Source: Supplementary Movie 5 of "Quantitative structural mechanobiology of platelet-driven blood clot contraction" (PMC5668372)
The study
The authors make clots from human platelet-rich plasma (healthy donors), start clotting with calcium chloride and thrombin in a glass-bottom dish, and film platelets and fibrin by confocal microscopy while the clot forms and contracts. Other experiments use rheometry and inhibitors of platelet myosin or of the platelet integrin that binds fibrin.

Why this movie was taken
It is a closer view of several platelets and platelet aggregates with the fibrin fibres around them. Platelets are green (calcein); fibrin is red (Alexa Fluor 594-labelled fibrinogen); yellow is where the two signals overlap in the image. No inhibitor is mentioned for this movie. Single panel, 20 frames. In general, z-stacks about 35 µm thick (slices 0.8 µm apart) were taken over 30 to 50 min; the frame interval of this movie, its start time after clotting, and whether frames are single slices or projections are not stated. No clock or scale bar is seen in the first and last frames.

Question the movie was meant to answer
How, if at all, do the positions and arrangement of the platelets and the fibrin fibres change over time?

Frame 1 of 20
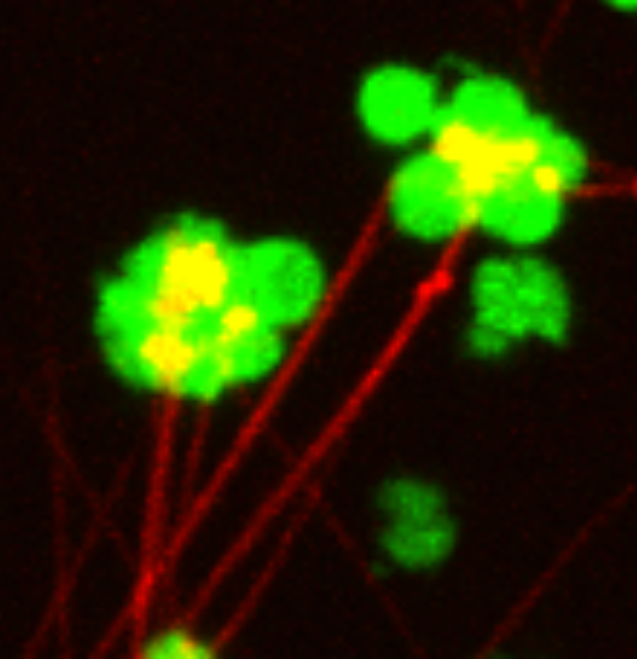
This clot, whose age is not given, is made of two partners: activated platelets, which retain calcein in their cytoplasm, and the fibrin network that thrombin has polymerised from labelled fibrinogen. Platelets bind fibrin through the integrin αIIbβ3, which links through talin to actin. From other work, non-muscle myosin IIA pulls on that actin (PMC8394358), and platelets extend filopodia to draw fibres in (PMC10449797), so that many small pulls shrink and stiffen the clot. The movie asks whether that happens here: whether platelets move, and whether fibres shift, bend or gather.

The system has already assembled. Platelets have clumped into two multicellular aggregates, each of several rounded bodies, and fibrin is concentrated within both, where its signal overlaps calcein. That could be fibrin already pulled in, fibrin that formed preferentially on the platelets, or partly fibres lying above or below them. Thick fibres, probably bundles, run from both aggregates toward a smaller fibrin-associated platelet body at the lower edge, so the groups look mechanically coupled. The bundles are straight, which fits tension but doesn't prove it, while thinner fibres cross the surrounding space. One bundle carries a dense fibrin knot just outside the upper aggregate, a useful natural marker. Two dimmer platelet bodies nearby show no obvious fibrin attachment, though they may lie out of focus.

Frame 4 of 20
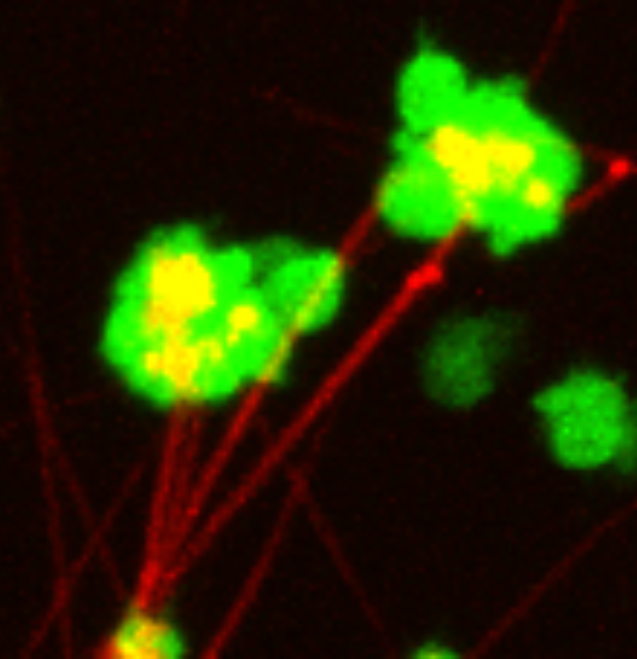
The platelets are gathering neighbouring fibres and platelets into tighter groups, with little sign yet of the aggregates being drawn together. The fibrin bundles that reached the lower platelet body side by side now converge just above it, mostly in the last step, as that body also shifts into view. It probably binds several fibres through αIIbβ3 and pulls them together by actomyosin, though the same tension could be dragging the body.

The upper aggregate takes its outlying round platelet snugly against the cluster, already in the first step. A thin process, probably a filopodium, arched from the cluster toward that platelet at the start, so it may have helped, and spiky protrusions still show at the margin. The side platelet of the other aggregate reaches out and overlaps the neighbouring bundle, possibly a new attachment, although it could lie at another depth. Bundles stay straight, and the knot has hardly approached the upper aggregate, so reeling-in there is slight at most.

The dimmer platelet bodies wander widely while the fibrin-linked aggregates hold station, supporting the idea that they are not anchored.

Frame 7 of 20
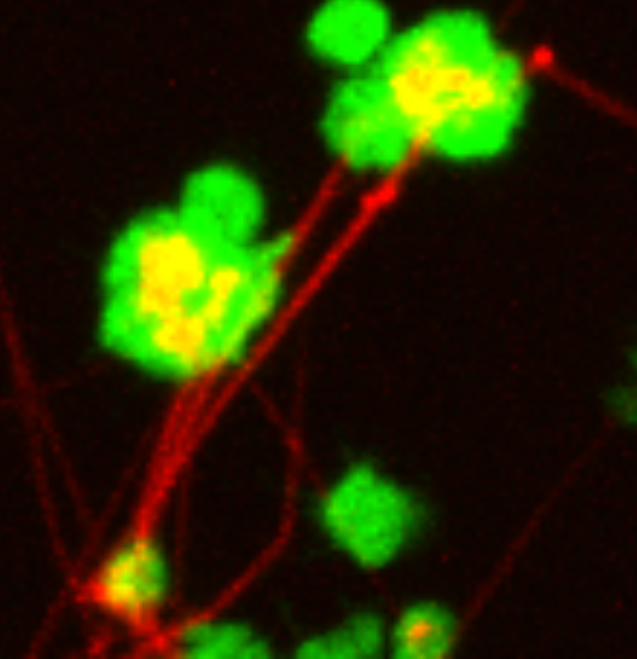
The platelets are now visibly reshaping the network. Most linked structures shift the same way, from stage drift or contraction elsewhere in the clot, so the spacing between them is the better measure. The lower platelet body has closed on the lower-left aggregate, and the bundles between them have gathered into a tighter sheaf, with the knot-bearing bundle swung against that aggregate and slightly bent. Another fibre, nearly straight before, develops a sharp kink toward the fibrin mass beside the lower body. Tension along its length can't do that, so it's probably pulled sideways or slackened.

The small fibrin bead on the upper aggregate's far side ends about a fifth closer to that aggregate's fibrin core, nearly all in the middle step. The core changes outline over the same frames, so rotation of the aggregate or a single pull fits better than steady hand-over-hand hauling. Its near knot roughly holds its distance, and the two aggregates have barely approached.

Both outer platelets look loosely held: one loses its snug contact, and the other leaves the bundle, weakening my attachment idea, while a pointed protrusion from its aggregate now lies along that bundle.

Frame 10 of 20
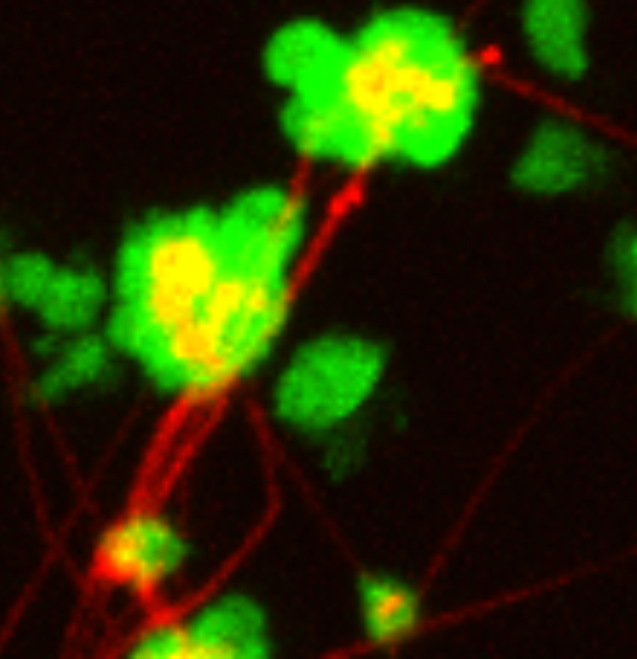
The clot is now contracting between its platelet groups. The two large aggregates draw together for the first time, closing roughly a tenth of their spacing step by step, and the lower platelet body closes on the lower-left aggregate by a similar fraction, so common drift can't explain it. The knot keeps its place beside the upper aggregate but nears the lower-left one, so the shortening is mostly at that end. That aggregate now overlaps the bundle that ran past it, probably taking in fibrin by actomyosin pulling through αIIbβ3, though rolling onto the bundle would look similar.

Its side platelet returns to the neighbouring bundle and stays there, so I dismissed attachment too early. The upper aggregate's outlying platelet also regains close contact.

The sheaf below bows apart and the kink persists, suggesting that some fibres slacken as their ends approach. A small fibrin-bearing platelet looks angular where fibres meet it, consistent with anchorage. Dimmer platelets still change places at every step, so they contribute little sustained pull.

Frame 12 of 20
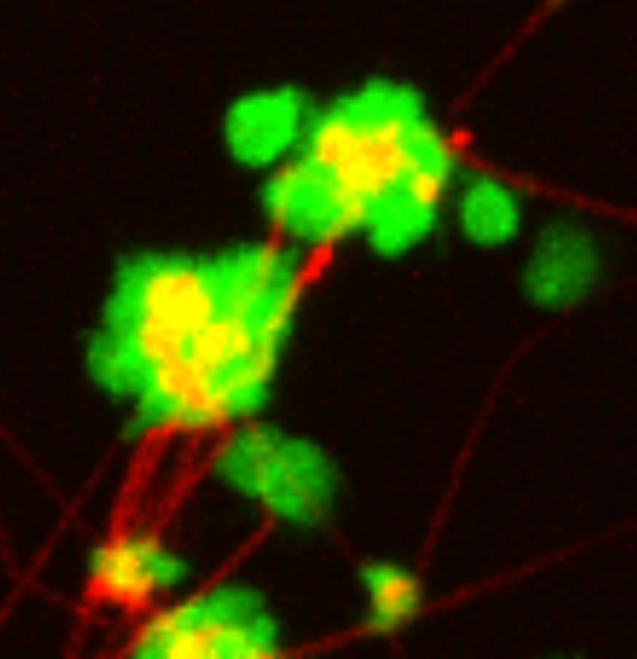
The clot's contraction speeds up and now spans the whole linked chain. The two large aggregates close about another seventh of their spacing: the first step continues the earlier pace, and the second covers roughly twice as much. The upper aggregate travels furthest, the lower-left one less and the lower platelet body least, while the bottom aggregate edges slightly upward; this graded convergence means real shortening, not uniform drift.

The knot stays just outside the upper aggregate while the bare bundle beyond it almost disappears beneath the calcein of the lower-left aggregate. This strengthens the case for uptake at that end, probably by αIIbβ3-linked actomyosin hauling, although platelets spreading along the bundle could add to it. The fibrin bead on the upper aggregate's far side comes little or no nearer, so its approach has paused.

The sheaf below shortens but splays wider, perhaps because its anchoring platelets spread or shift. The outlying platelet of the upper aggregate pulls away again, so its adhesion remains weak. A dimmer platelet now overlaps the kinked fibre, but binding is unproven.

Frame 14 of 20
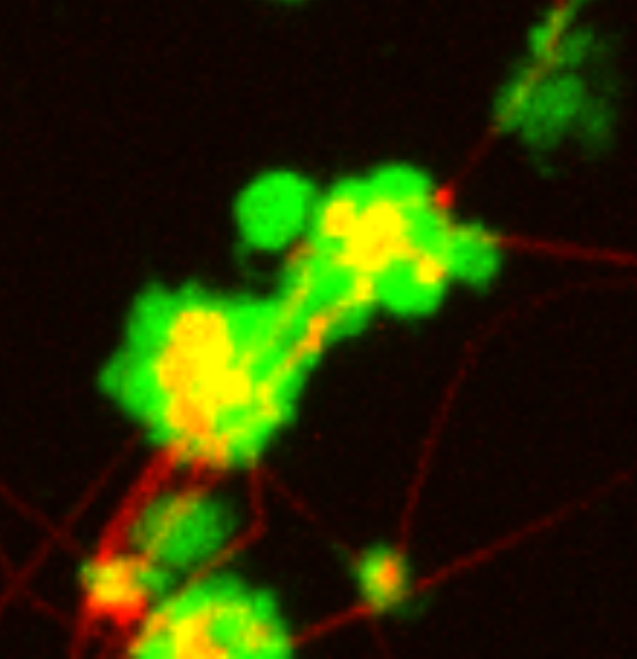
The two large aggregates are joining into one contractile unit. Their fibrin cores close by roughly another eighth, about three quarters of it in the first step, and platelet cytoplasm now bridges the gap, covering both connecting bundles. The knot keeps its distance from the upper core and still nears the lower-left one, yet calcein has crept over it from the upper side. Platelets have therefore probably spread along the bundle there, so my uptake reading needs qualifying: some fibrin is being covered rather than hauled in.

In the second step the upper aggregate's far-side fibrin bead comes in to its margin, ending the pause. A small neighbouring platelet joins the aggregate beside the adjacent fibre over both steps. On the fibre leading to the bead, a compact platelet body comes into view where that fibre bends gently, with dimmer platelets crowded around it. A trace of it already lay on the same fibre at the field's edge, and its spacing from the bead does not shrink, so the general shift of the clot carries it into view and nothing shows it being hauled in yet.

The sheaf below shortens only slightly. The dimmer platelet leaves the kinked fibre, which stays bent, so that platelet wasn't holding the kink. A thin fibre beyond bows widely, suggesting low tension: load is carried unevenly.

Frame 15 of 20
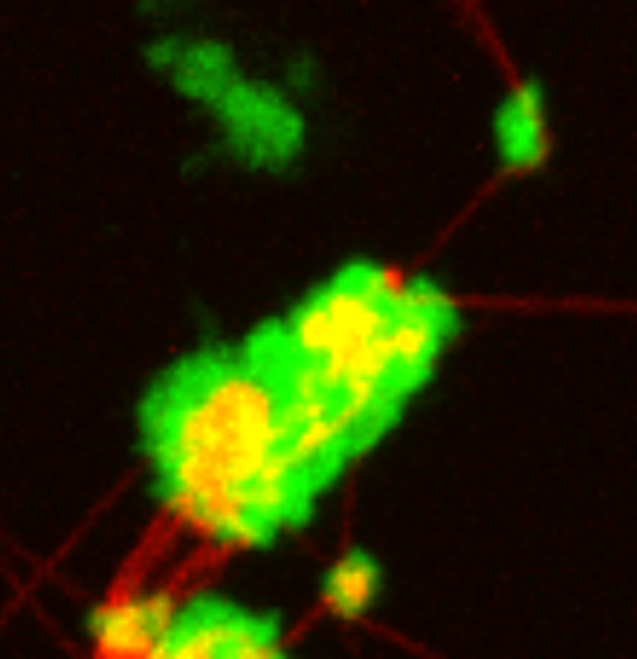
The platelets fuse the two large aggregates into one compact, elongated mass, in the biggest single-step contraction so far. The whole field also shifts most here, so this step may span more time than the others. The fibrin cores close by about a quarter, and the waist between them fills with calcein-bearing cytoplasm. The knot, now inside this mass, nears the lower-left core much more than the upper one, so real shortening is still concentrated there, while platelet spreading probably fills the waist. The outlying round platelet is no longer separate and may be the lobe on the joint flank. The fibrin bead sits in a notch at the far margin.

The pull reaches outward: the small fibrin-bearing platelet comes about a third closer to the lower-left core, and its outer fibre appears to swing round. The mass now overlies part of the bowed thin fibre from that platelet, so the short fibre between them is probably that fibre's near end. The lower sheaf shortens only modestly.

On the bead's fibre, the compact platelet body now stands clear of its dim neighbours, which have left, and the bend there has sharpened while the body keeps the same spacing from the bead. That is consistent with anchorage, with the fibre's outer part swinging around it, and not yet with hauling toward the mass.

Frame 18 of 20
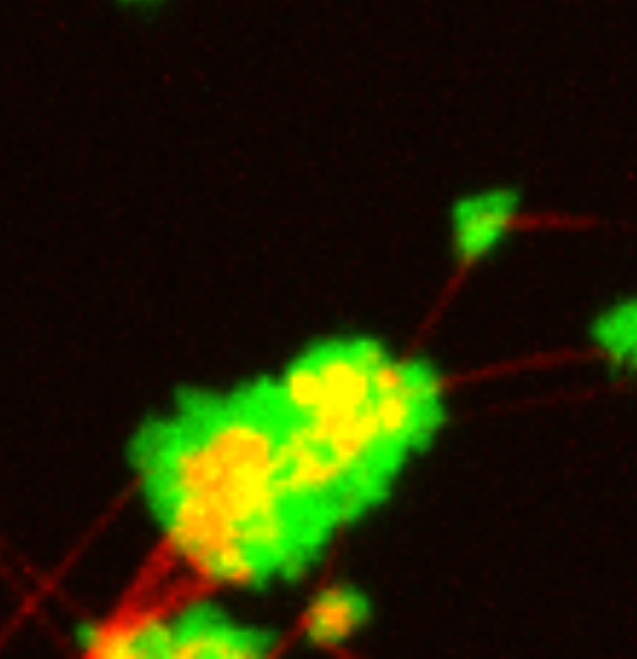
The fused platelet mass now compacts from within, more slowly than in its joining step. The two fibrin cores close by another sixth or so, with little change in the last step, and the fibrin band between them grows shorter and thicker. If the dense spot in that band is still the knot, it now nears the upper core by about a third while barely approaching the lower-left one, the reverse of the earlier pattern. The mass becomes stouter, as expected if actomyosin is pulling fibrin inward through αIIbβ3.

The far-side bead moves from the margin into calcein-bearing cytoplasm and about a quarter closer to the upper core, so platelets have hauled it in as well as covering it, unless the aggregate rotated. Its anchored platelet comes slightly closer to that core, mainly in the first step. That platelet turns angular as its outer fibre swings sharply round, suggesting load redirected through it.

Another platelet enters at the end of the side fibre, probably drawn in, though drift could contribute. The sheaf below shortens modestly, and its strands converge on the lower body, now partly out of view. The upper core again travels furthest and that body least, while the dim, apparently unlinked platelets leave in the opposite direction.

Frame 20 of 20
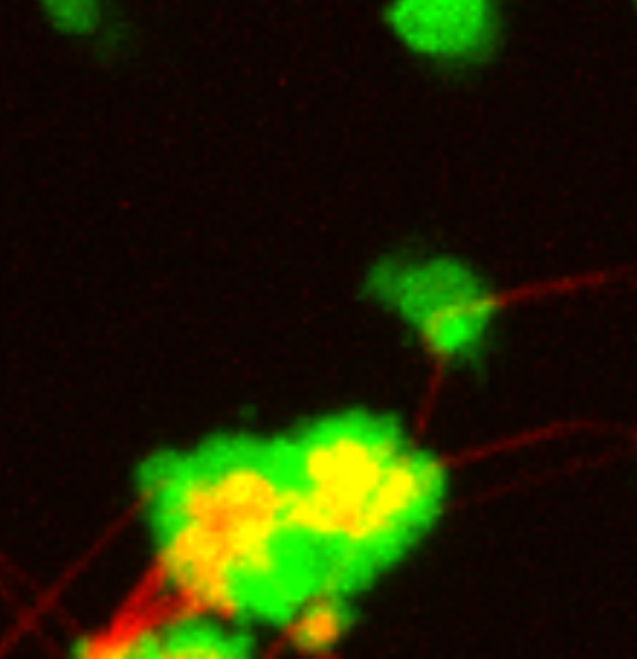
The clot keeps contracting to the end, drawing nearby attachments into the fused platelet mass. Its fibrin cores close by another tenth or so while the mass turns, bringing them nearly side by side. The far-side bead merges into the upper fibrin region, which favours inward hauling over platelets merely covering it.

The anchored platelet comes almost a fifth closer to the upper core over both steps as its linking fibre shortens. The small fibrin-bearing platelet meets the mass, mainly in the last step, and platelet cytoplasm covers the fibre between them. The lower sheaf shortens by roughly a seventh, only approximately because its lower body is leaving view.

I should correct my side-fibre reading: its platelet is gone and the bare fibre bends, so stable capture is unsupported. In the middle frame a platelet, perhaps the same one, overlaps the anchored platelet's outer fibre instead. By the last frame that stretch is bare and a dim platelet overlaps the anchored one, so these contacts look brief and binding is unproven.

Overall, linked platelets converge and fibrin condenses among them, while unlinked ones come and go. This fits αIIbβ3-coupled actomyosin contraction, though this movie doesn't test either molecule.

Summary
Platelets turn a fibrin network into a contracting one by binding its fibres and pulling them in. Other work assigns this to αIIbβ3 coupled to actin and myosin IIA (PMC8394358). No clock or interval is given, so times are frame numbers. At frame 1, two aggregates with fibrin-rich cores are already linked by bundles to each other's surroundings and to a lower platelet body. Up to frame 7, platelets mainly gather local fibres, and the two cores barely approach. By frame 10 the cores are converging, and the pace rises from frame 11 to 12. By frame 14 cytoplasm bridges the gap; frame 15 brings the largest single-step contraction and fuses the aggregates. Slower compaction and turning follow to frame 20, while a far-side fibrin bead, an anchored platelet and a small fibrin-bearing platelet are drawn inward. Overall, core spacing falls by nearly two thirds, and the lower sheaf by roughly half, though its lower end is leaving view. Dim, apparently unlinked platelets come and go.

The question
Yes: fibrin-linked platelets converge, and fibrin becomes concentrated among them. Frames 1 and 7 show separate aggregates with similar core spacing; frames 12, 15 and 20 show them approaching, fusing and compacting. Fibres rearrange too: bundles gather into a sheaf (frame 7), the connecting bundles shorten and become covered by platelets (frames 12 to 15), and other fibres kink, bow or swing round. Changing spacings rule out simple common drift. The study's companion movie shows the same outcome in another chain of aggregates, so this is not a single chance case. In a model of clot contraction, shortening fibres carry attached platelets together passively, and adhesion between them follows (PMC10449797), which matches this order. The movie answers clearly that positions and arrangement change, but only partly how: hauling, platelet spreading, rotation and depth shifts are not fully separated, rates are unknown, and myosin and integrin are not tested.

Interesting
First, shortening is lopsided and seems to change sides. From frame 1 to 12 the knot nears the lower-left core by over a third but the upper one by only about a seventh; from frame 15 to 18, if the dense spot in the band is the same knot, it nears the upper core instead. Aggregates may differ in pulling activity or grip, or take turns, although spreading contributes. Moderately sure of the first part, less of the reversal; test by photobleaching marks along bundles and tracking them in 3D, with and without blebbistatin.

Second, load seems uneven: straight bundles coexist with a persistently kinked fibre (frame 7) and bowed ones (thin fibre at frame 14, side fibre at frame 20). In simulations, strain concentrates in bundles between platelet clusters (PMC10449797). Slack fibres might limit how tension spreads and stiffens the clot. Sure of the shapes, less of the tension; test by laser-cutting individual fibres and measuring recoil.

Third, some platelets stay unanchored beside contracting neighbours, possibly because their integrin is less active or they have no fibre within reach. Low confidence, since dim ones may be out of focus; test with the activation-specific antibody PAC-1 at low, non-blocking dose and full z-stacks, following each platelet's motion.

